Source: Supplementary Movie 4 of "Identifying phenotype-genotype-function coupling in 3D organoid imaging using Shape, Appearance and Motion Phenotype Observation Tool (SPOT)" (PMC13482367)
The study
The authors build software that detects, outlines and tracks organoids in time-lapse videos and measures their shape, appearance and motion, then apply it to mouse and human gut organoids under genetic and chemical changes.

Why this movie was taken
It tests the effect of WNT on organoids grown from non-cancerous duodenum biopsies of three patients. After 7 days in complete medium (HOM, which contains WNT), they stay in HOM or move to ENR (EGF, Noggin, R-Spondin only), with WNT3A added on day 3, 6, 9 or never. Five labelled panels show these conditions. Imaging is label-free (brightfield with phase contrast filter); each frame is a 2D extended-focus projection of 11 planes over 1000 µm, about hourly for 14 days. For each patient the registered video comes first, then boxes and tracks, then outlines, so the clock restarts. Overlay colours only tell tracked organoids apart; a white dot marks the current centroid. The white bar's length is not stated for the movie.

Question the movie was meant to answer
How do organoid size, shape, appearance and movement change over time in each medium, and does the timing of WNT3A addition matter?

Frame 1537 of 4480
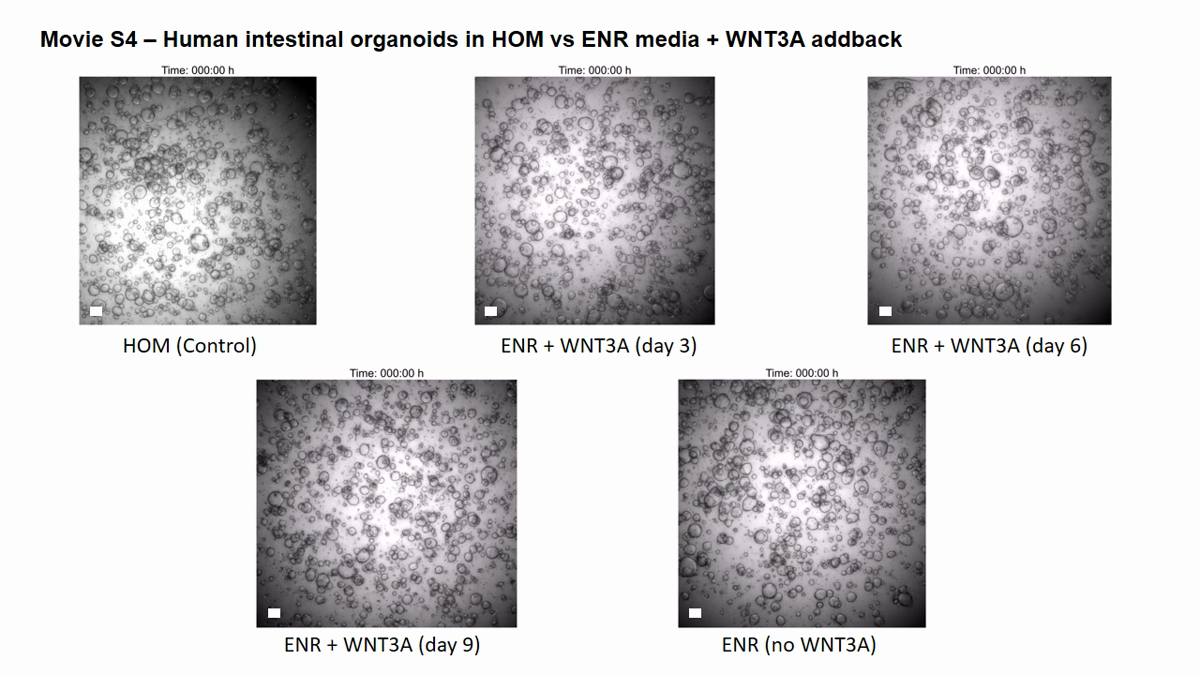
These duodenal organoids are starting the test in a WNT-supported, probably stem- and progenitor-rich state. In all five wells, most are small round cysts with a thin refractile wall around a clear lumen. Sizes vary widely within each well, but I see no obvious budding or widespread darkening. Some apparent contacts may be organoids at different depths, flattened together by the projection.

Each cyst is a closed gut epithelium, normally one cell thick with its apical side facing the lumen. In other work, stem cells and progenitors divide to enlarge the wall, ion and fluid secretion inflates the lumen, and differentiated cells are eventually shed into it. EGF drives division and Noggin blocks the differentiating BMP signal. R-Spondin keeps Frizzled receptors on the surface, but amplifies a WNT signal rather than replacing the ligand. Human gut epithelium generally makes too little WNT of its own to sustain culture without mesenchyme.

The experiment therefore asks how long organoids moved to ENR can live on residual WNT signalling, and whether WNT3A on day 3, 6 or 9 still finds cells able to resume growth. At 0 h, after the shared week in HOM, the wells look broadly alike, so this is the baseline for later divergence.

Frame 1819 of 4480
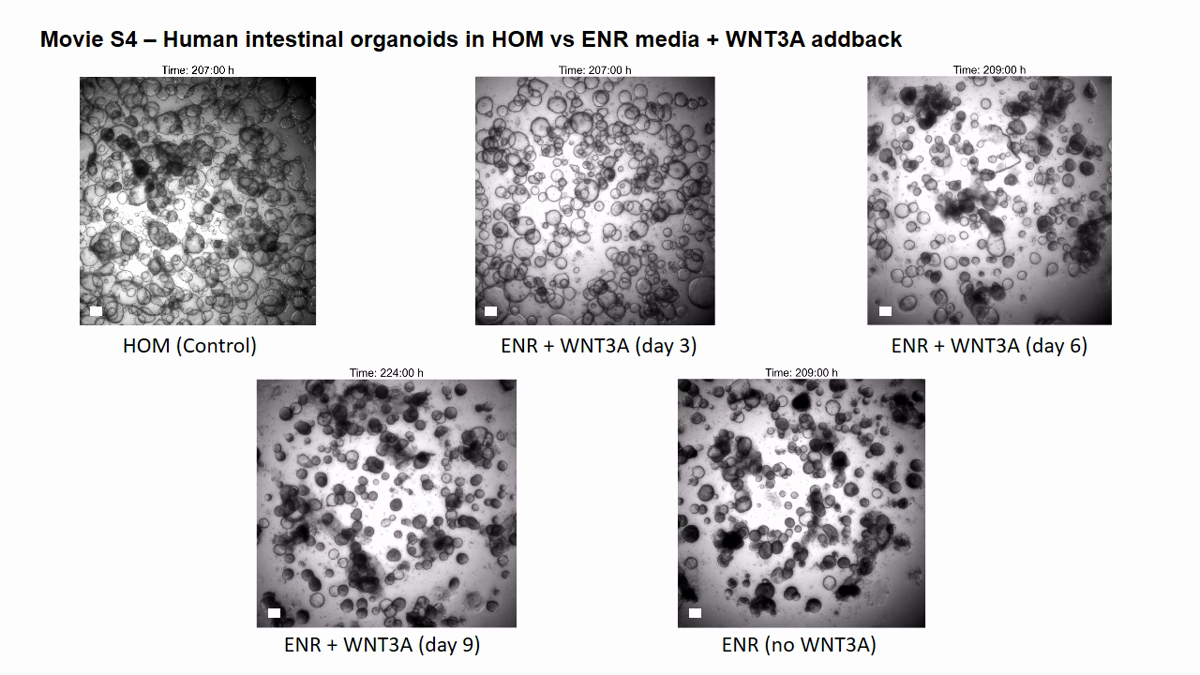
Without added WNT, these epithelia probably stop renewing: progenitors differentiate and dying cells shed into the lumen faster than division replaces them. The ENR cysts stay small and darken gradually from about day 3, and by about 209 h most in the no-WNT well are grey to opaque, with some drawn into ragged clumps. The delay suggests that residual WNT signalling and existing progenitors run down slowly. In other human gut organoids, differentiation in ENR also brings a darker look, from thicker walls and shed cells in the lumen (PMC9285512), so brightfield cannot separate differentiation from death. Clumping may reflect weakened matrix or overlap in the projection.

WNT3A on day 3 halts the decline. At 97 h, a day after addition, that well holds small grey cysts with a minority opaque; its dark area then stays flat while cysts widen visibly between about 116 and 129 h, and by 207 h larger, clear cysts dominate. Enough cells could still divide and rebuild a fluid-filled lumen. About 65 h after the day 6 addition, clear cysts sit among dark clumps, a partial rescue at best. The day 9 well, at 224 h, is only about 8 h past addition, too soon to judge.

HOM cysts expanded until crowded, and at about 207 h a few near the crowded middle begin to darken, perhaps from shed cells or nutrient limitation.

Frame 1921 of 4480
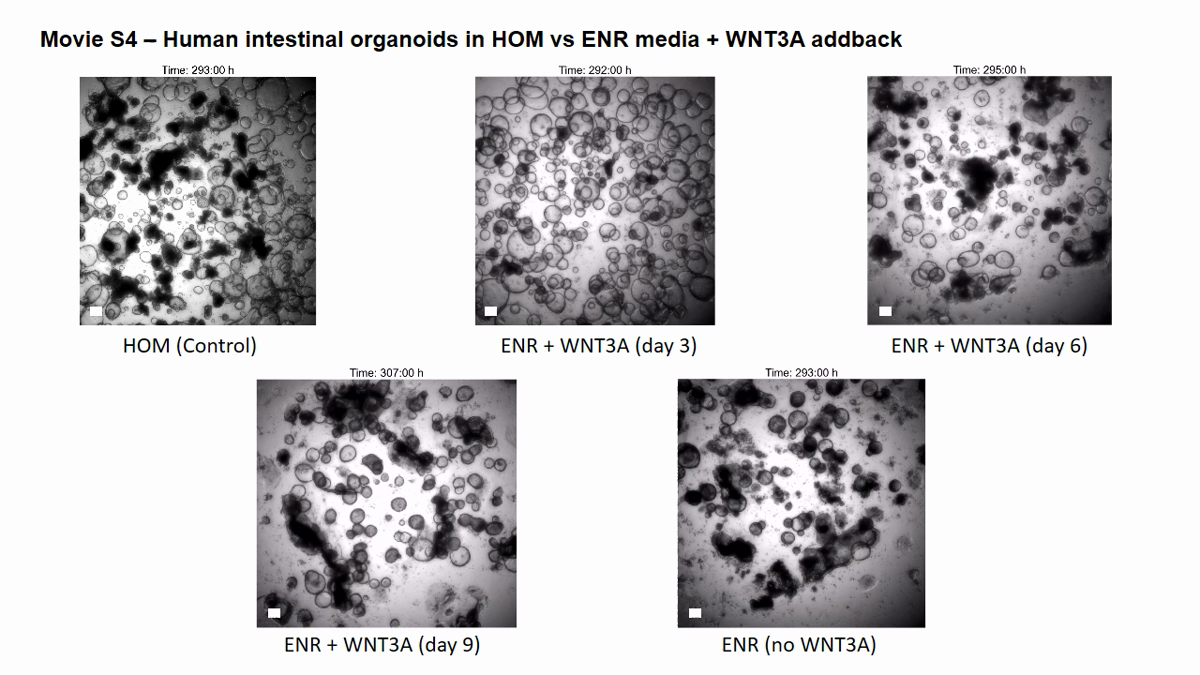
Continuous WNT does not protect the HOM epithelium, which fails abruptly. Only one or two HOM organoids are dark at about 201 h, but by 222 h the dark area has grown from roughly 7 to 25% of the central well, starting where cysts are most crowded; clear cysts survive mainly along one side. So many neighbours failing within a day suggests a shared trigger, more probably local nutrient or waste limits in a large, crowded epithelium than WNT loss, if the ligand was maintained. The day 3 well keeps mostly clear, inflated cysts to 292 h; set back early, it may simply be behind on that path.

In the day 6 well, clear cysts persist and several enlarge, while neighbouring dark organoids gather into dense clumps, so rescue seems to depend on whether each organoid still holds WNT-responsive cells. In the day 9 well, isolated grey bodies hold their size to about 288 h and begin to widen and lighten by about 301 h, some 85 h after addition, beside clumps that do not recover. That delay fits regrowth from few surviving progenitors, although a few clear cysts also persist without WNT3A. There, most organoids stay dark, and clumps merge and fray amid debris, consistent with continuing death and weakened matrix.

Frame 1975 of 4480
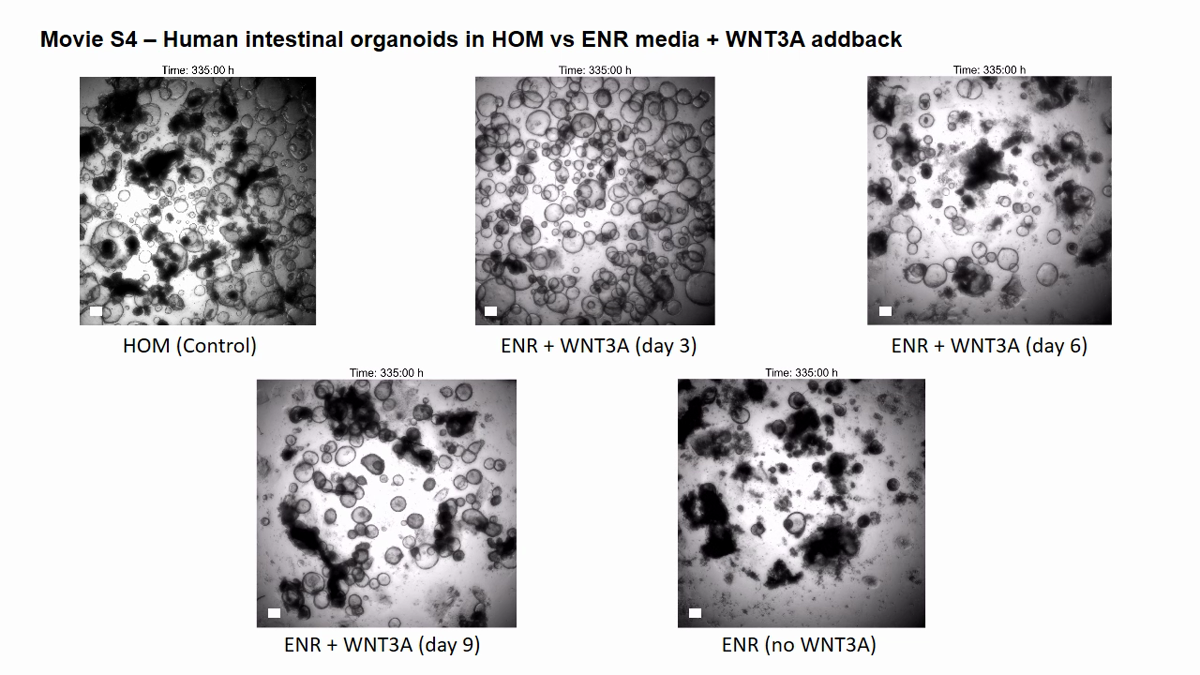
By the end of the 14 days, WNT3A seems to be preserving epithelium that is failing without it. In the no-WNT well, a chain of joined organoids draws in over about 40 h to a compact, opaque mass, neighbouring dark organoids merge into a solid block, and debris builds up. Probably, dying cells release their contacts and lumens collapse, while surviving cells or weakened matrix pull the remains together.

Swelling alone does not mean rescue. One cyst there is widely inflated at 319 h, is a smaller dark body in the same place at 325 h, and is a ragged remnant joined to debris by 331 h. Such a sudden loss of volume suggests that the wall gave way and did not reseal. Another inflates by about 312 h and survives with dark material inside, so a few epithelia still secrete fluid.

The day 9 clumps barely change over 28 h, but the well keeps many clear cysts, and isolated bodies that were grey and static until about 288 h end roughly 30% wider and clearly lighter. That supports some late regrowth as well as maintenance. In the day 6 well, clear cysts persist while clumps loosen. The day 3 well stays mostly inflated. HOM remains mixed: some large cysts still expand, one around a dark core that may be shed cells or an overlapping organoid.

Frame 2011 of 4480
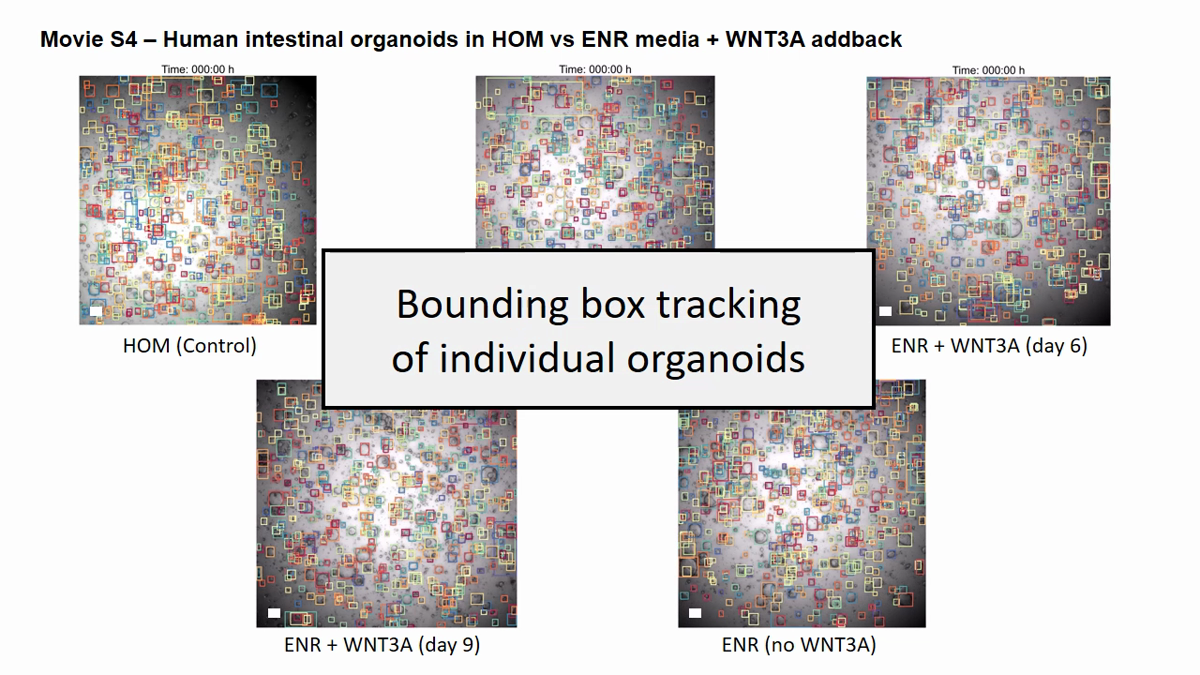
The organoids have not recovered. The record holds at 335 h and then restarts at 0 h, with the same patient's wells now carrying tracking boxes, so no new biology has passed.

The restart does put the baseline beside the outcome. All five wells begin with many small, separate epithelia, densely spread and broadly similar in size, so the later differences probably arose during the test and not from unequal seeding. By 335 h the no-WNT well holds far fewer distinct bodies, mostly opaque aggregates, while the day 3 well still holds many separate, inflated cysts. Lost individuality is therefore part of the WNT-deprived outcome, through merging, disintegration or both.

Following each organoid could show whether a late clear cyst darkened and recovered or never failed. A box reports extent and position, not viability, and a few oversized ones at the well edges probably enclose clusters or background.

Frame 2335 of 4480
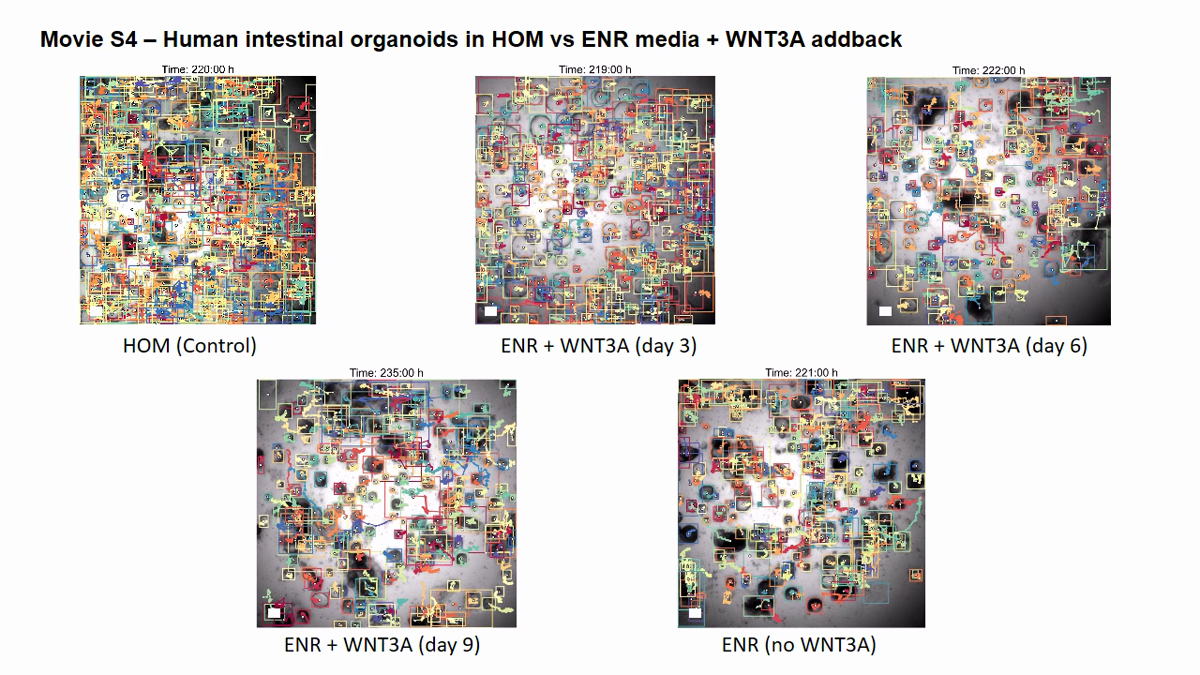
The replay, now with tracks, separates growth from movement. HOM epithelium expands early: its boxes already enlarge and overlap by 43 h, while those in the ENR wells stay small and separate. Retained WNT therefore seems to drive rapid division and lumen filling within two days, well before the dark masses conspicuous at 220 h. The day 3 well still holds small, partly dark organoids at 89 h and fills with larger boxes by about 174 h, so rescue takes days, as expected if surviving progenitors must first rebuild the wall.

In the no-WNT and day 9 wells, dark organoids are widespread by about 90 to 100 h, and many later leave long, drawn-out tracks as clumps form. Because most of the day 9 history predates its WNT3A, this movement probably belongs to decline: softened matrix, sinking or mutual pulling, rather than crawling. Merging can also shift a centroid, and the crowded overlays do not establish whether individual dark cysts recovered.

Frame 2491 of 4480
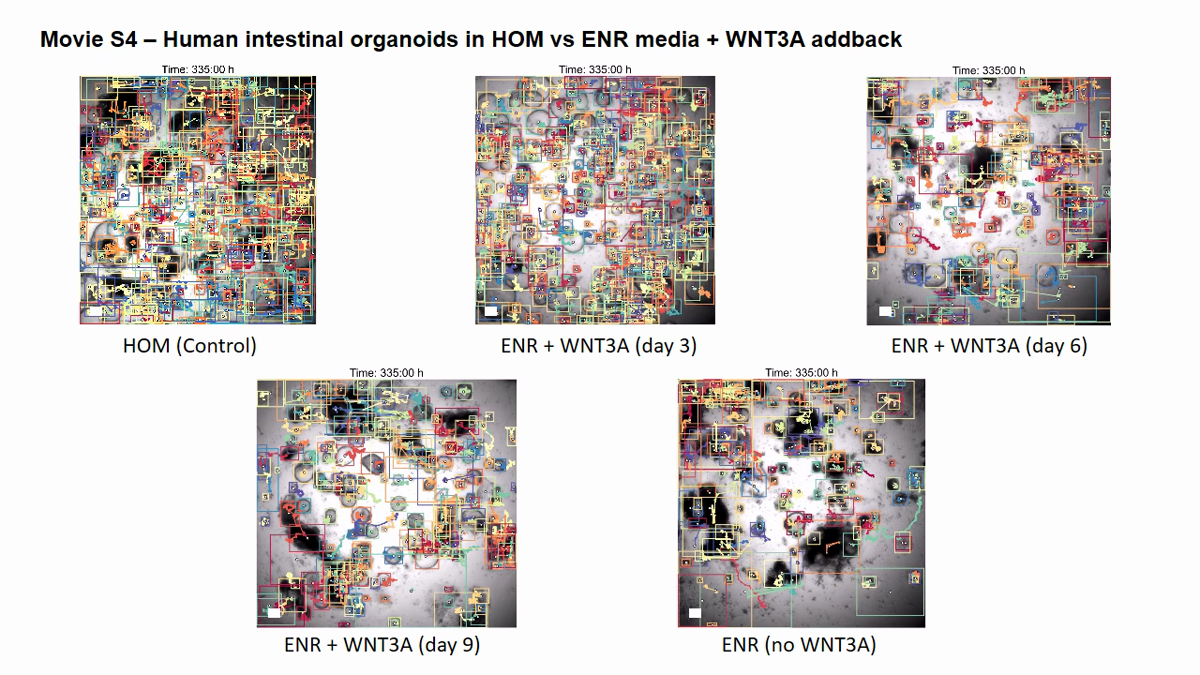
Without WNT3A, the failing epithelia now move and end as collectives. Dark organoids that were still mostly separate at 221 h gather into a few large opaque masses by about 284 to 305 h. At least one mass then shifts as a unit toward the well edge, leaving smaller bodies and debris behind. Such joint displacement fits passive movement through loosened matrix better than independent crawling, though contraction by surviving cells could contribute. Fewer boxes here need not mean equally many deaths, because merged organoids lose their separate identities.

WNT3A from day 3 keeps the epithelium both inflated and spatially stable: many separate clear cysts persist to 335 h, mostly with compact tracks. The later additions stay mixed. The day 6 well forms a dense central mass by about 285 h while rounded clear cysts survive around it, and day 9 keeps clear cysts beside consolidating clumps. Decline therefore seems local to particular organoids and not uniform across a well. In HOM, dark masses spread, yet some large cysts remain inflated.

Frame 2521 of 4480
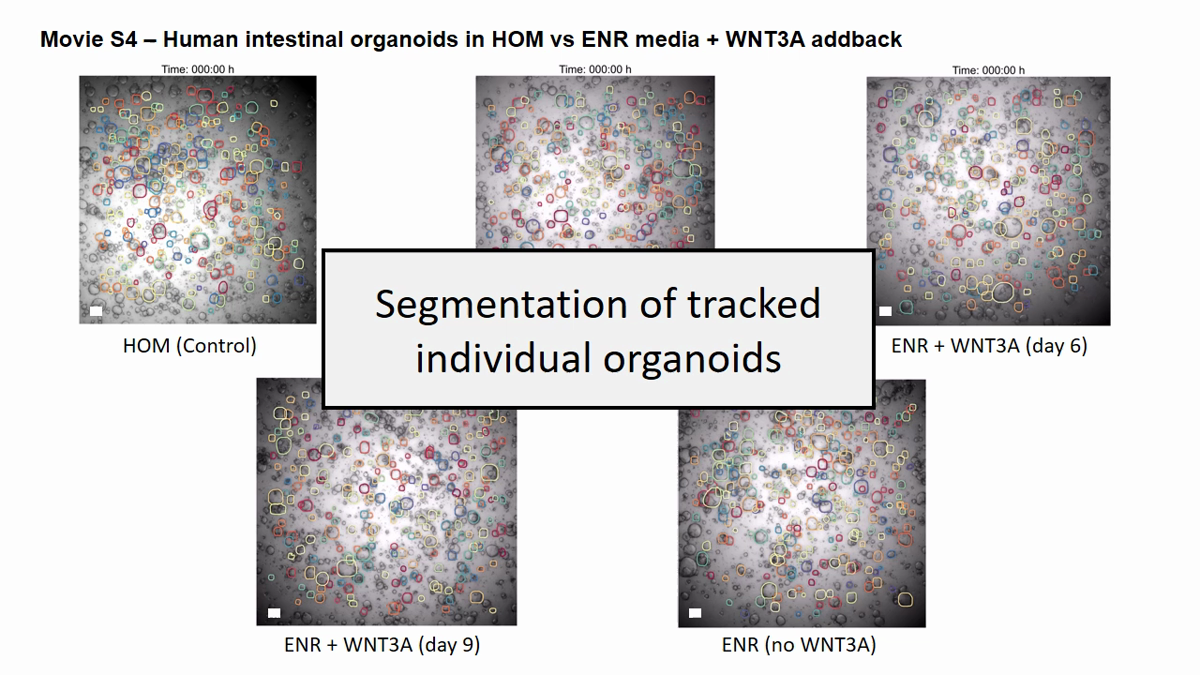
The organoids have not changed: the record holds at 335 h, then restarts at 0 h with the same patient's wells now carrying outlines, so dark masses giving way to small clear cysts is not recovery.

The outlines add epithelial shape to the baseline. In all five wells nearly every traced organoid is close to circular, as expected when fluid pressure stretches a closed epithelium evenly around one lumen. None shows clear crypt-like buds. In other gut organoids, budding usually accompanies local niches and differentiation, so the uniform rounding fits, but does not prove, a progenitor-rich state after a week in WNT.

Outlines can now help separate later fates: a widening smooth contour would suggest lumen filling, while a shrinking or irregular one would suggest collapse or merging. Several cysts, including large clear ones at the edge of the no-WNT well, are not outlined, so the traced set is a sample and not a count of living organoids.

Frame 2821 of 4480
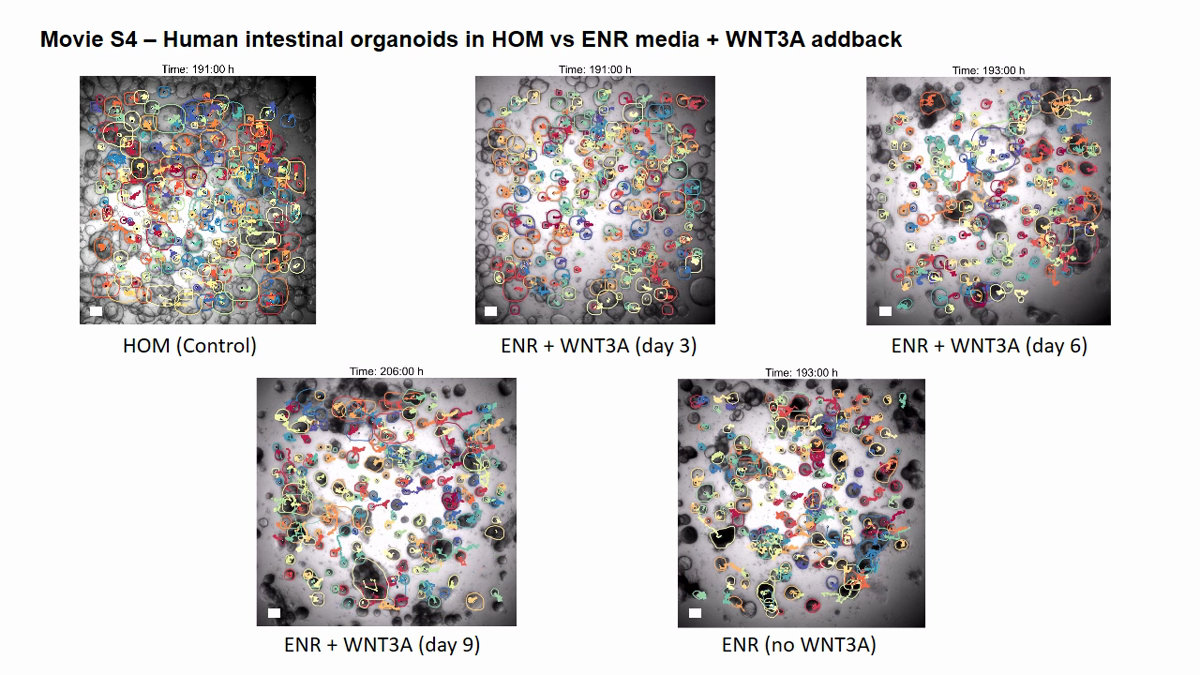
The outlines now separate two epithelial fates: inflation around one lumen, or loss of the sphere. HOM contours widen by 35 h and, by 191 h, press together, some with flattened sides, as expected when growing fluid-filled cysts are confined by neighbours, though projection overlap adds to this. Day 3 contours stay small through 113 h and then widen while remaining mostly round. That well is already less dark than the day 6 and no-WNT wells at 113 h, so WNT3A probably spared many epithelia before they failed, as well as possibly reversing decline in others.

In the no-WNT and day 9 wells, small round bodies darken first, and by about 200 h some outlines have become large, angular or elongated around opaque masses, suggesting collapse and merging rather than lumen growth. At 206 h the day 9 well is still about 10 h before addition yet holds some clear cysts, so its later clear cysts may include survivors, not only rescued organoids.

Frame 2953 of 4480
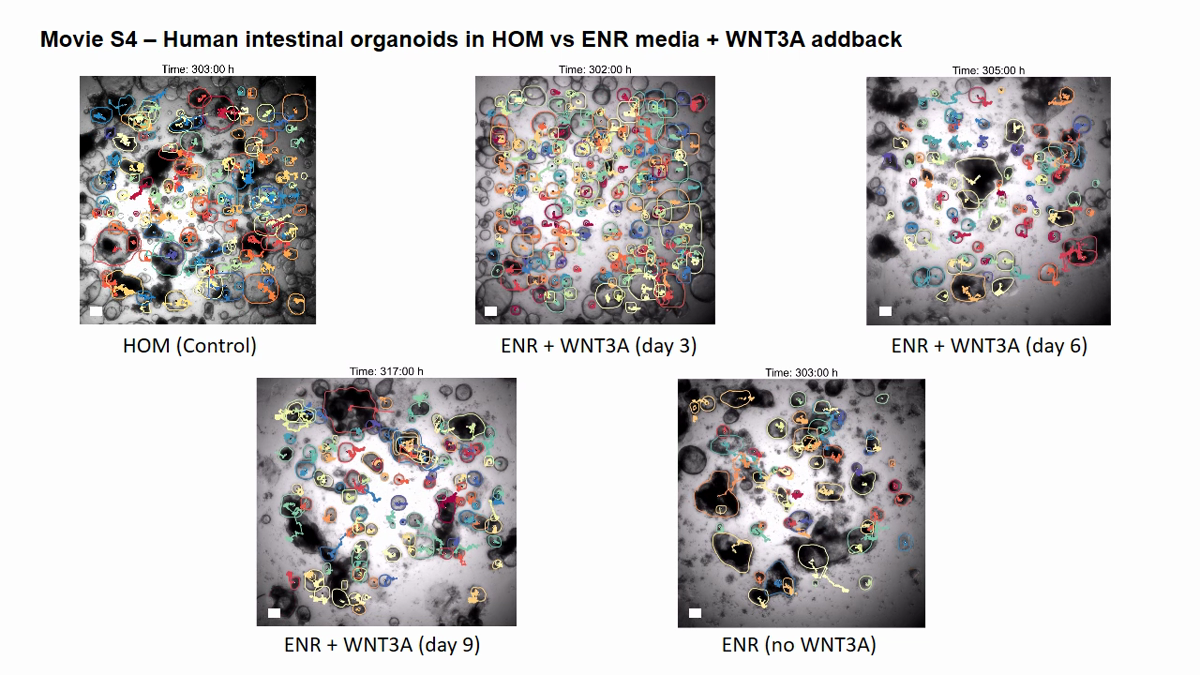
Failing epithelia without WNT3A now condense in bursts. In the no-WNT well, small dark bodies join larger opaque masses from about 232 h, and one lobed mass, fairly steady from 270 to 283 h, shifts toward the well edge by 303 h. In the day 6 well, a loose grey central cluster at about 252 h darkens and closes up by 271 to 281 h and draws in further by about 295 h. Drawing together like this suggests more than drift: surviving cells may pull through adhesions and actomyosin, so contraction deserves weight alongside passive movement. Collapse of softened matrix could look similar, and opacity cannot show which cells are alive.

The day 3 epithelia keep round contours and roughly their spacing to 302 h, so intact lumens and firm anchorage seem to go together. In the day 9 well, rounded clear cysts persist beside the clumps, and some isolated grey bodies widen and lighten by about 300 h, consistent with slow growth some 85 h after addition. HOM masses spread between still-inflated cysts, so WNT alone does not prevent collapse.

